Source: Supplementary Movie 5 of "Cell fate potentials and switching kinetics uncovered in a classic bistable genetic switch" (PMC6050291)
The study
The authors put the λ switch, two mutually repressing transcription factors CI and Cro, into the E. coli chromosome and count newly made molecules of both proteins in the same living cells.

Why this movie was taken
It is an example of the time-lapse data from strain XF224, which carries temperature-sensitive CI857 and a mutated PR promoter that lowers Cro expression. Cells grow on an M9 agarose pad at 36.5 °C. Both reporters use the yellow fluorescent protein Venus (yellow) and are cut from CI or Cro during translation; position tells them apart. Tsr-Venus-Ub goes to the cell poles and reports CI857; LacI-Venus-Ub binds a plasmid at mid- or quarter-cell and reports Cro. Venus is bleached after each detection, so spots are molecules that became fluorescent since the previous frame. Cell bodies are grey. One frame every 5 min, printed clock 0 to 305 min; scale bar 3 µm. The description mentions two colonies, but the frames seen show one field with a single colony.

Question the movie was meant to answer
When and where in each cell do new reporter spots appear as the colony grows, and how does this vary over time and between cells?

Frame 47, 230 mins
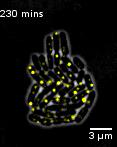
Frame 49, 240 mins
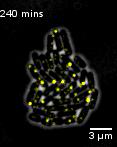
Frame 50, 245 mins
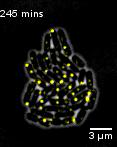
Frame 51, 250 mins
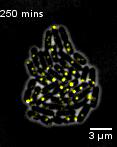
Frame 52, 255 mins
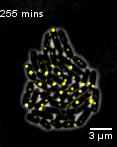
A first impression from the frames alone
One outer cell relights an interior site after a lull while its polar signal varies separately. Seen: from about 230 to 265 min a spot well inside this cell recurs along with the outer-pole spot. The interior spot fades before the pole around 270 to 275, the pole fires alone at 285, then a strong interior spot returns at 295 to 305 while the pole is weak. Established: in this assay a polar spot reports CI857 and a plasmid-bound interior spot reports Cro. Inference: this cell may move from mixed CI857 and Cro expression to CI857 alone and then to Cro with little CI857. It is the clearest candidate for alternating expression in the movie. Division may mean that the late spot belongs to a daughter, and Tsr at a forming division site remains possible.

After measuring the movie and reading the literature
One cell's Cro signal dims, then returns
In one bacterium at the colony edge, an inner spot that probably marks new Cro protein dims for about 25 minutes and brightens again while the polar spot marking CI flickers, much like the switching the paper already plots for other cells.

The λ switch pits CI against Cro. In this strain new CI857 is read from spots at the cell pole and new Cro from spots on a plasmid inside the cell. The first reader saw one edge cell whose inner spot faded and came back while its polar spot varied separately, and suggested it passed from both proteins, to CI alone, to Cro with little CI.

First, what could not be tested. The movie is too small and compressed to outline this cell, so its length, any division near 255-275 min and any septum at the spot remain open. Two attempts to separate end from interior spots by measurement failed; the second scored pole and interior alike here, and called 28-49% of spots in the Tsr-only control interior. That the inner spot is Cro rests on position and on the paper's own calibration.

What is seen, in one cell: the inner spot runs at 557-1784 display units from 230 to 265 min, falls to 186-286 in all five frames from 270 to 290, and is back at 905-1474 from 295 to 305. An unseeded tracker found the same site, one of 2 such lulls in 41 tracks. The field did not dim with it. Shuffling gives p 0.003 to 0.013, which would not survive correction for choosing this cell.

The description needs narrowing. The inner spot is visible in brightness in 16 of 16 frames, even at 285 min. The pole is also low at 275-280, dipped earlier, and is bright at 300 min in luma. The two spots are uncorrelated overall, and the late negative correlation is not significant. So a Cro lull and recovery is supported; a clean passage through three states is not.

Lulls are not particular to this circuit: one appears among 9 tracks in the Tsr-only control, none among 18 in the LacI-only control and one among 16 in the other same-strain movie.

If the spot is Cro, within the paper's Cro zone for lengths of 2.4-3.5 µm, this is what the paper reports: stochastic production with four states, and lineages in Fig. 3 where Cro pauses and returns while CI largely continues. Twenty-five minutes is in the tail of its dwell times, and its average anticorrelation is weak, about -0.15, so one short trace showing none is no surprise. Counting noise, Tsr at a septum and division remain as rivals, together about a third of the probability.

The cell is one more example of a published result. Raw images with segmented lineages would settle its identity.

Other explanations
1. Low-copy counting and maturation noise with no change of promoter state: about 15%. For: about 4-5 molecules per 5 min, one cell chosen from about 40 tracks, p 0.003-0.013 uncorrected, and 1 of 9 lull tracks in the Tsr-only control. Against: five consecutive low frames.
2. Tsr at a forming septum or new pole, so the site reports CI: about 10%, raised after a check. For: the site is near mid-cell; the inner end and any septum are unresolved; the body-on-both-sides test failed to exclude it. Against: a site kept for 75 min, no constriction noticed by eye at 270-305 min, and Fig. 1c.
3. Division as the cause of the lull: about 7%. A division near 255-275 min is not excluded. Against: the site and its distance from the pole stay similar across the lull.
4. Focus, bleaching or display artefact as main cause: about 3%. Field-wide measures are steady; a local z shift of one plasmid focus is not excluded.

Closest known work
PMC6050291 (source, opened): nearest. Same strain, assay and behaviour, quantified in 94 traces (Fig. 3 legend; Methods say 96). What is left as new: nothing beyond one more example cell. PMC4070997 (opened at keyword passages): two-colour PRM/PR reporters with CI857, bistability, hysteresis and lysogeny-to-lysis switching; accumulated reporters, not new molecules per 5 min. PMC2214838 (not opened, listing): noise-induced toggle-switch models. PMC4389348 (not opened, listing): modelled fluctuations in the λ switch.

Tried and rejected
Ellipse segmentation of control cells failed: 8 Movie 2 spots, all d<0.6, since polar spots fell outside the masks. A second attempt, asking whether dark body lies on both sides of a spot, also failed: in the main movie it scored 16 of 16 for the interior site and 16 of 16 for the pole, and in the Tsr-only movie 28-49% (end-to-end neighbours can count as body on both sides). Neither is used as support. Yellow alone under-reports dim spots, so luma was added. Alternation of the two spots was tested and not significant. Placing the cell's inner end or a septum was inconclusive. Searches for earlier λ single-molecule papers by title did not return them.

